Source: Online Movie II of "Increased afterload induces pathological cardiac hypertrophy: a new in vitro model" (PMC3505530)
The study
The authors cast heart cells from newborn rat ventricles in fibrin to make strips of engineered heart tissue (EHT), each held between two hollow, elastic silicone posts in a 24-well format. They film the spontaneous contractions and test how the tissue responds when the load it works against is raised, or when it is given endothelin-1 or phenylephrine.

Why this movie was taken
It belongs to the description of the loading method, in which a metal brace is inserted into the hollow posts to stiffen them (spring constant 0.95 N/m without, 11.5 N/m with the brace). Greyscale video with no fluorescent marker. Two panels side by side, each with one EHT running vertically between a post at the top and one at the bottom. The panels are probably without and with braces, but are unlabelled; which is which, and whether both show the same EHT, is not stated. No clock or scale bar; frame interval not given.

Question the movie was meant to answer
How do the movement of the posts and the beating of the tissue compare with and without the metal braces?

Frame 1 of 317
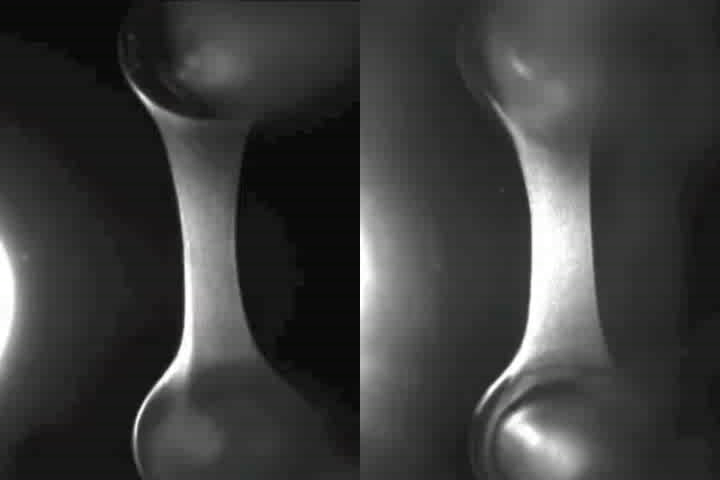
Each strip is a small piece of artificial heart muscle: neonatal rat cardiomyocytes, with the fibroblasts and other non-muscle cells that normally accompany them in such preparations, set in fibrin and anchored around two silicone posts. In tissues of this kind, cells compact the fibrin and cardiomyocytes align along the line of tension and couple through gap junctions. A spontaneous action potential can then spread through the strip, calcium enters and is released from the sarcoplasmic reticulum, and myosin pulls on actin nearly in unison. The posts act as springs: they bend inward as the muscle shortens and pull it back to length as it relaxes. A brace makes them about twelve times stiffer, so the same force should move them far less and the beat should become nearly isometric.

Both strips have already remodelled into compact bands, narrow in the middle and flaring where they grip the posts, the shape expected of a matrix held under tension. Neither shows a break or detachment. One still frame cannot tell whether either muscle is resting or contracting. The strong reflection inside the right panel's lower post might come from a metal brace, but post movement will be the better test. The brighter right strip probably reflects lighting, not more muscle.

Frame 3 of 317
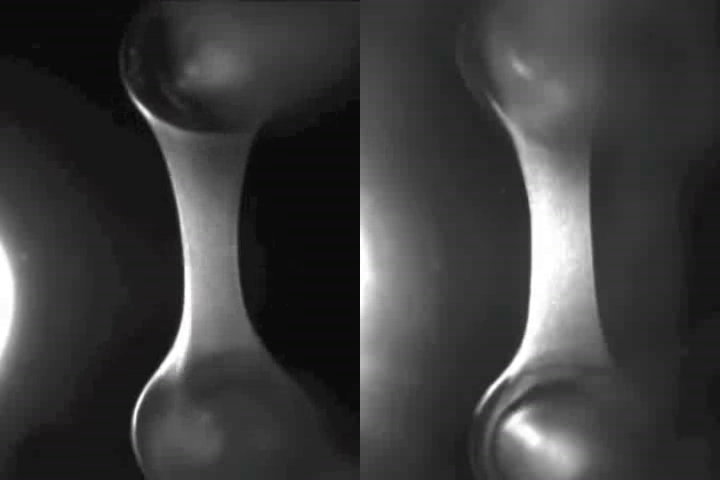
The left muscle has begun a beat: it held its length for the first frame step, then shortened within the next, pulling both posts inward until the visible strip between them was roughly a tenth shorter. Both ends moved together, which fits an action potential spreading through coupled cardiomyocytes faster than this frame rate resolves. Calcium release and cross-bridge cycling probably follow in most cells nearly at once, so the strip pulls as one muscle instead of twitching in patches. The tissue also flares more steeply into both posts, as expected when a strip of nearly constant volume shortens. Its first-frame length was therefore probably the relaxed one.

The right strip and its posts did not visibly move. That would suit braced posts, with the left ones free to bend, but this muscle may simply be between beats. Stillness alone cannot separate a muscle developing force without shortening from one that is resting.

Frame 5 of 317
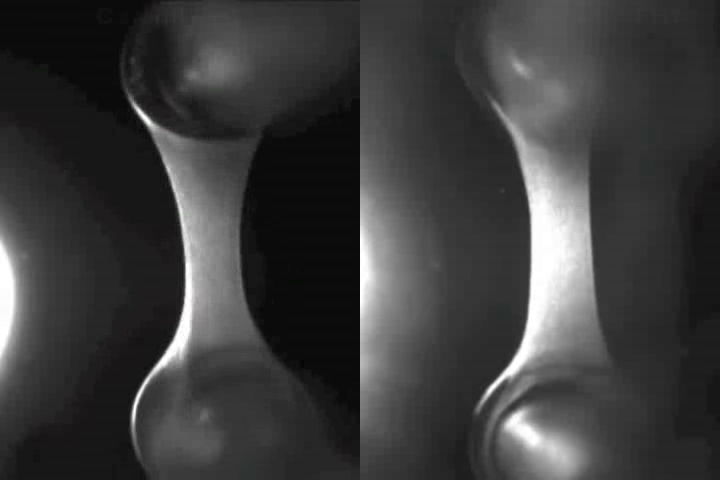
The left muscle shortens further and is now at or near the peak of its beat. Both posts move inward again in the first frame step, taking about another 6 percent off the visible strip, less than the 10 percent of the step before. That slowing fits an auxotonic contraction, in which load grows as the muscle shortens: each bit of post bending adds elastic resistance, until cross-bridge force and post recoil balance. The apparent hold in the second step is probably a repeated video frame, so it does not show a plateau of tension. Cytosolic calcium is probably already falling as the sarcoplasmic reticulum takes it back up, but enough myosin remains attached to hold the posts in. Relaxation is not yet visible.

The right strip and its posts still show no movement while the left completes its shortening. If the two panels are not synchronised, this muscle may be between beats, so braced posts remain likely but unproven. A faint caption starting to appear above the panels is not yet readable.

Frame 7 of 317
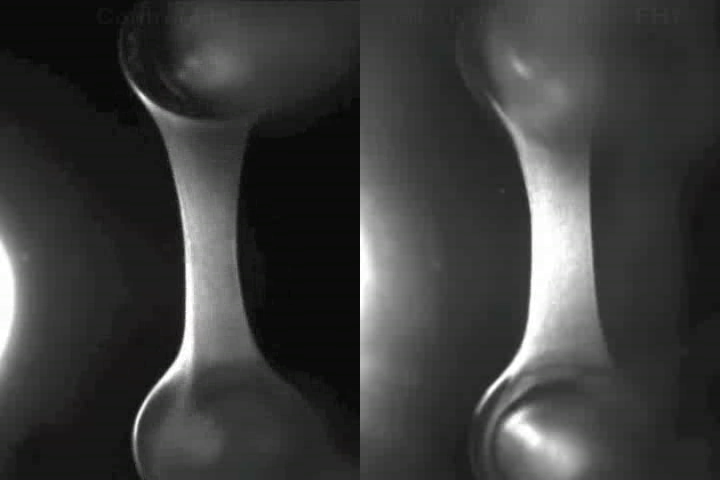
The left muscle is now relaxing, and the bent posts are pulling it back out. Both posts move apart in each frame step, slightly less in the second, and the visible strip lengthens by roughly 15 percent, close to what the beat took away. Its waist thins slightly and its flares become gentler, as expected when tissue of nearly constant volume is stretched. Underneath, SERCA and the sodium-calcium exchanger are probably clearing calcium from the cytosol, so thin filaments switch off and cross-bridges detach. Elastic energy stored in the silicone then re-extends the cells. The slowing fits recoil that weakens as the posts straighten, with some remaining cross-bridges and tissue viscosity possibly adding drag.

The right muscle and its posts still do not visibly move, though it could be between beats. The caption over the left strip now appears to begin "Control", which supports unbraced posts there and makes braced ones on the right likelier.

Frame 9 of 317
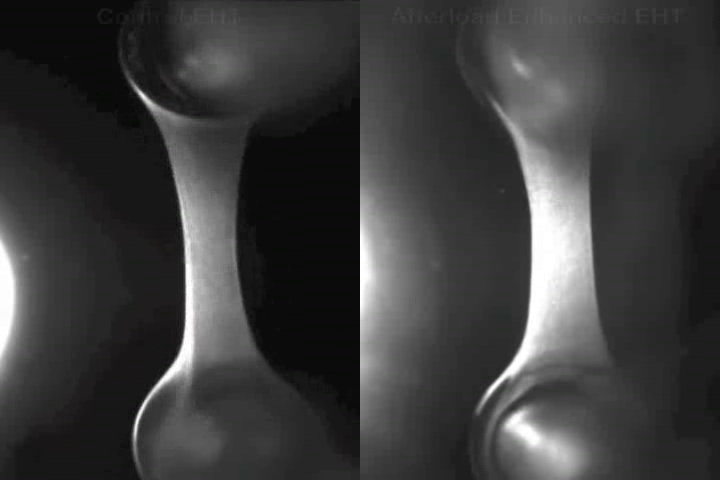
The left muscle is now in diastole. It re-extended quickly over the previous interval, and now the strip and both posts hold almost still, so nearly all of the relaxation was over within about two frame steps. The posts have probably reached the point where their remaining pull is balanced by the passive tension of the fibrin, matrix and resting cells, rather than by cycling cross-bridges. With cytosolic calcium low, the sarcoplasmic reticulum can refill while sodium and calcium channels recover for the next spontaneous action potential.

The captions now read "Control EHT" on the left and "Afterload Enhanced EHT" on the right, which settles the panel identities and makes stiffened posts on the right the natural reading. That muscle has stayed still through a complete control beat: its waist has kept its width to within a few tenths of a percent, and its posts have not approached each other. Equal force on posts twelve times stiffer should still shorten it by about one percent, so it is probably resting rather than pulling isometrically. Its own beat timing is not yet known.

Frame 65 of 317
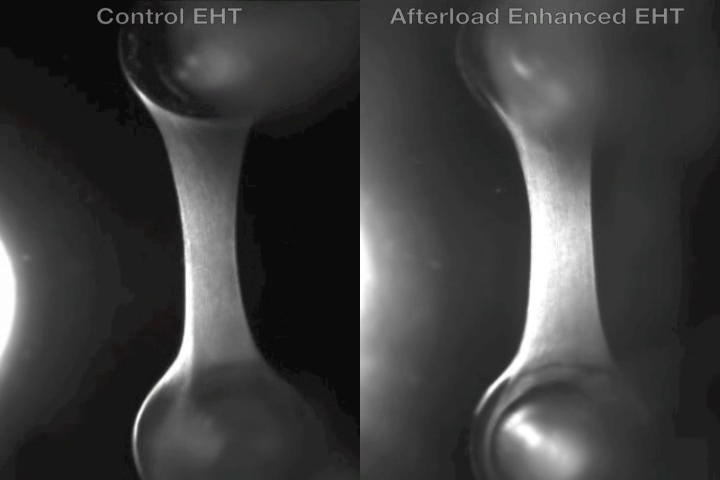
The afterload-enhanced muscle has started to beat. It stayed quiescent until frame 32, while the control completed four beats, then at frame 33 its waist thickened by about 3 percent in one or two frame steps and both posts moved inward slightly. Its second beat came only five frames later, before the first had fully relaxed; the next three followed at nine, eight and seven frames. A speck in the bath drifts beside it even while it rests, so the early stillness was a real pause. Rat EHTs are known to alternate bursts of fast beating with silence (PMC4160570), and this looks like the start of a burst, probably set off when pacemaker-like cells reached threshold again. The posts move only about one-twentieth as far as the control's, so the beat is nearly isometric but not motionless.

The control muscle has made seven more beats and returns to the same resting length and shape, with no sign of contracture or slippage. In the latest cycle, about eight frames long, it shortens by about 17 percent, almost entirely in one frame step. It then recoils mostly in one step, with a small tail that probably reflects late cross-bridge detachment and tissue viscosity. Its brief hold at peak is a repeated frame.

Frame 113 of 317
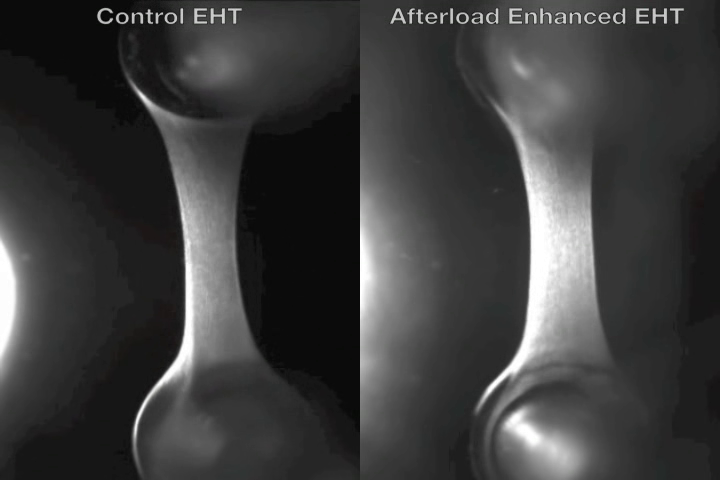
The afterload-enhanced muscle now beats regularly, about every seven frames, and completes seven beats while the control completes six. In each, its waist thickens by about 3 percent and both posts lean inward together, taking just under one percent off the strip, so its cells generate tension nearly isometrically. Tension rises within about one frame and falls over two to three, as expected if calcium release recruits cross-bridges faster than calcium removal lets them detach. Between beats its waist stays about 0.7 percent thicker than before the burst began, perhaps because the short interval leaves a little residual tension. The two muscles drift in and out of phase, so each follows its own pacemaker.

The control muscle is still cycling between the same two states. Its diastolic length and outline match those of six beats earlier, so each relaxation still clears enough calcium to avoid building up residual tension, and the tissue is not creeping along its posts. In the latest beat it shortens by about 15 percent in one frame step while its waist thickens by about a tenth, then recoils over about two steps with a small tail. The first step of its apparent hold at peak is a repeated frame, so it says little about how long tension lasts.

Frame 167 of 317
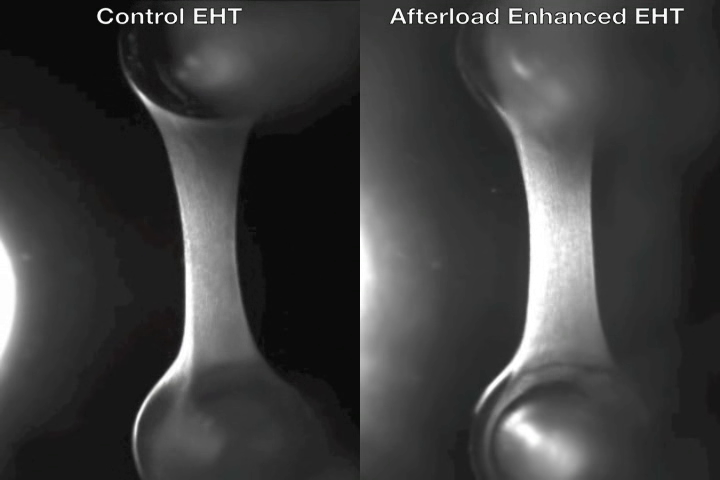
The afterload-enhanced muscle keeps up its burst, with eight more beats about 6.7 frames apart. Each beat thickens the waist by the same 3 percent and draws the posts in by the same small amount, so there is no sign of fatigue or of failed beats. The thickening is larger than such slight post movement would produce in a strip of constant volume, which predicts well under one percent. The muscular middle probably shortens by several percent while tissue nearer the posts stretches, although a change in the strip's cross-section could contribute. Its cells would then be working against their own compliant ends as well as the braces. In other work, such load sustained for a week leads to hypertrophy and lower force (PMC6686025), far too slow to show here.

The control muscle repeats the same beat six more times, with its diastolic length, waist and grip on the posts unchanged. In the latest beat both posts swing inward mostly in one frame step and the waist thickens by about 11 percent, close to what constant volume predicts for its 17 percent shortening. It then recoils almost fully in one step, with a small tail before rest. The extra frame at peak is a repeat.

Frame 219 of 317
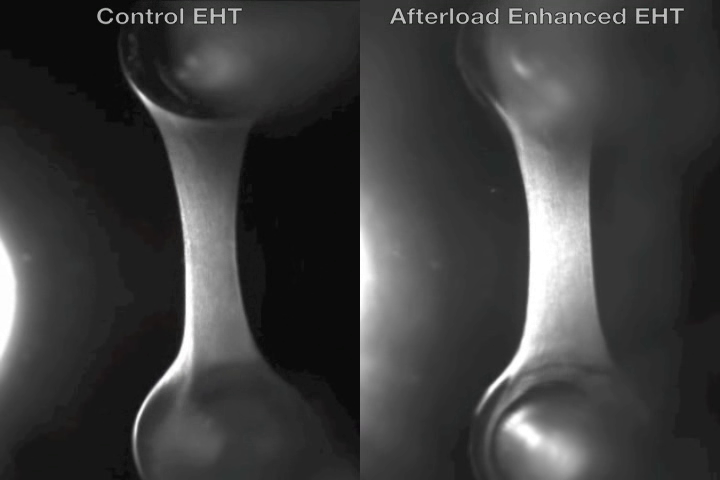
The control muscle has completed about six more beats and still returns to the same diastolic length, waist and grip on the posts, so its excitation, calcium clearance and matrix anchorage remain stable. The latest beat catches both flanks of the twitch. The muscle makes about a third of its shortening, then pulls both posts to peak, about 15 percent shorter. It next gives back almost a third of that, recoils most of the remaining way, and finishes with a small tail. The pauses on the way up and down are repeated video frames, so they are not mechanical phases. Shortening thus takes about two new images and relaxation about three, which suggests tension falling somewhat more slowly than it rises, probably because cross-bridges detach gradually as calcium is removed.

The afterload-enhanced muscle makes seven more small beats in the same time, about 6.7 frames apart, including one that begins at frame 212 and one starting as the interval ends. Its waist thickens by about 3 percent and its posts lean inward slightly each time, at unchanged amplitude. Its relaxation also lasts about twice as long as its rise. Active near-isometric contraction is therefore visible; only its force is not.

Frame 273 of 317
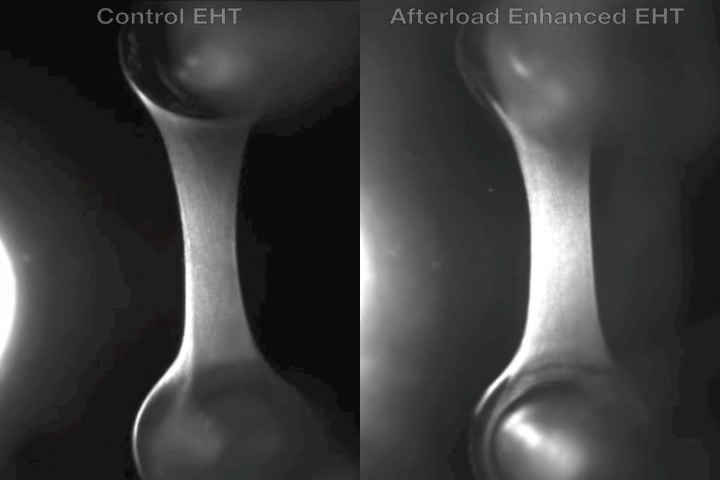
The control muscle is still in a stable beating pattern: it returns to the same diastolic length, waist and post grip as about six beats earlier, so there is no sign of residual tension or tearing. In the latest beat it shortens slightly, then reaches its peak, about 16 percent shorter, within one frame step. After a repeated frame it gives back about a quarter, then recoils most of the way in a single step. Tension thus seems to fall gradually before the fast recoil, probably as falling calcium lets cross-bridges detach. This supports the asymmetry suggested earlier without relying on the repeated frame.

The afterload-enhanced muscle makes eight beats in this interval, about seven frames apart, each with the same 3 percent thickening of the waist and slight inward lean of both posts. Its amplitude has not changed since the burst began. If it makes force similar to the control's, it stores only about one-twelfth as much elastic energy in its posts, yet still spends ATP on tension. Its cells would also avoid some of the force loss that comes with shortening.

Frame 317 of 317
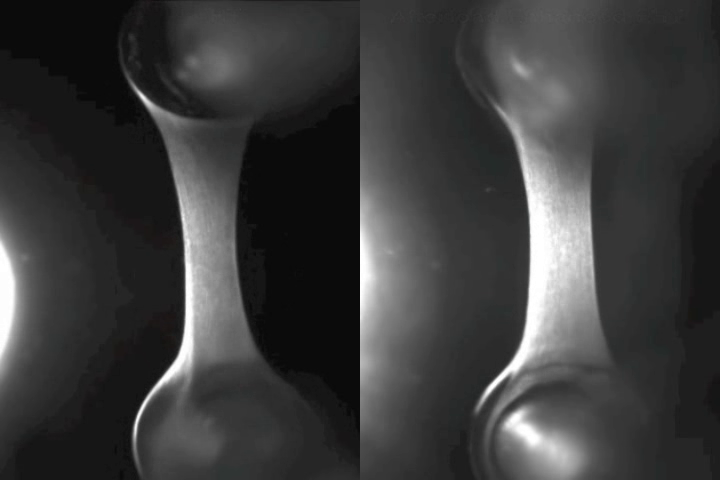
Both muscles end the movie still beating. The control makes five more beats and returns to the same diastolic length and waist, without visible creep or loss of grip. In its last beat it pulls both posts most of the way inward in one frame step, then shortens a little more to its peak as its waist thickens. Most of the recoil follows in the next new image, with a small remainder before rest. The two apparent holds are repeated frames. This beat alone shows little asymmetry, so in the control the slower fall of tension is modest and lies mainly in the late tail.

The afterload-enhanced muscle makes seven beats in the same time, the last one starting in the final frame, about seven frames apart and at unchanged amplitude. Its waist thickens by about 3 percent and its posts lean inward by about one-twentieth of the control's swing. Its twitch shows the asymmetry more clearly, rising in about one frame and relaxing over two to three. The braces thus remove nearly all visible post movement without stopping the beat. How much force each muscle makes would need a calibrated scale or a force sensor.

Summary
Each strip is a coupled band of neonatal cardiomyocytes in compacted fibrin, pulling on two springs. A spontaneous action potential probably spreads through gap junctions, calcium activates cross-bridges, and the strip shortens as one muscle. The post recoil then re-extends it as calcium is cleared. The control muscle starts at rest (frame 1), shortens by about 15 percent (frames 2–4), and is back to length by frames 7–9. It beats 37 times, on average about every 8.7 frames, always returning to the same length and grip. The afterload-enhanced muscle, named by its caption from frame 9, rests until frame 32 and begins to beat at frame 33. After an irregular start (intervals of 5, 9 and 8 frames) it settles to one beat about every 6.9 frames and is still beating in frame 317, at its 42nd beat. Each beat thickens its waist by about 3 percent but draws its posts together by just under one percent of strip length. Its beat is therefore near-isometric, not absent. Absolute rates cannot be given because the frame interval is unknown.

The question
The movie answers it well for movement and in part for beating. Without braces, both posts swing inward by about 15–17 percent of strip length in total and the waist thickens by about 11 percent. With braces, the posts still move in every beat, but only about one-twentieth as far if both panels have the same magnification. Twelvefold stiffer posts predict about one-twelfth for equal force, so the braced muscle probably pulls with similar or somewhat lower force; the measurement is too small to say more. The braced tissue keeps beating rhythmically, with more beats per frame than the control during its burst. That rate difference is uncertain: about a third of the control's frames are repeats and hardly any of the other panel's are, so the two recordings may have been timed differently. One strip per condition, possibly different tissues, also leaves muscle differences open.

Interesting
1. The afterload-enhanced muscle goes from silence to a burst at frame 33. A speck in the bath drifts throughout, so the silence is not a frozen image. Rat EHTs in other work beat in bursts of 8–10 s at 4.4–4.6 Hz between pauses of 30–40 s (PMC4160570), and an unbraced EHT in this paper's other movie stops abruptly. The pause is therefore probably normal burst behaviour, not an effect of the brace. High confidence in the event, moderate in the cause. Test: minutes-long recordings of the same EHT with and without braces, with voltage dye.

2. The braced strip thickens more than its post movement explains: constant volume predicts well under one percent, whereas the control's thickening fits its shortening. The muscular middle probably shortens by several percent and stretches softer tissue near the posts, so its cells are less isometric than the posts suggest. Rotation or flattening of the strip could mimic this. Moderate confidence. Test: track surface beads along the strip, image sarcomeres, and view from the side.

3. The braced muscle relaxes over two to three frames after rising in about one; the control shows a weaker asymmetry and a late tail. Gradual cross-bridge detachment, calcium removal or tissue viscosity could cause it. Moderate confidence. Test: fast calcium and force recording, then SERCA inhibition. By contrast, the control's apparent slowing from about 8 to 9 frames per beat shrinks to 5–10 percent when repeated frames are left out, so it may be a timing effect of the video.

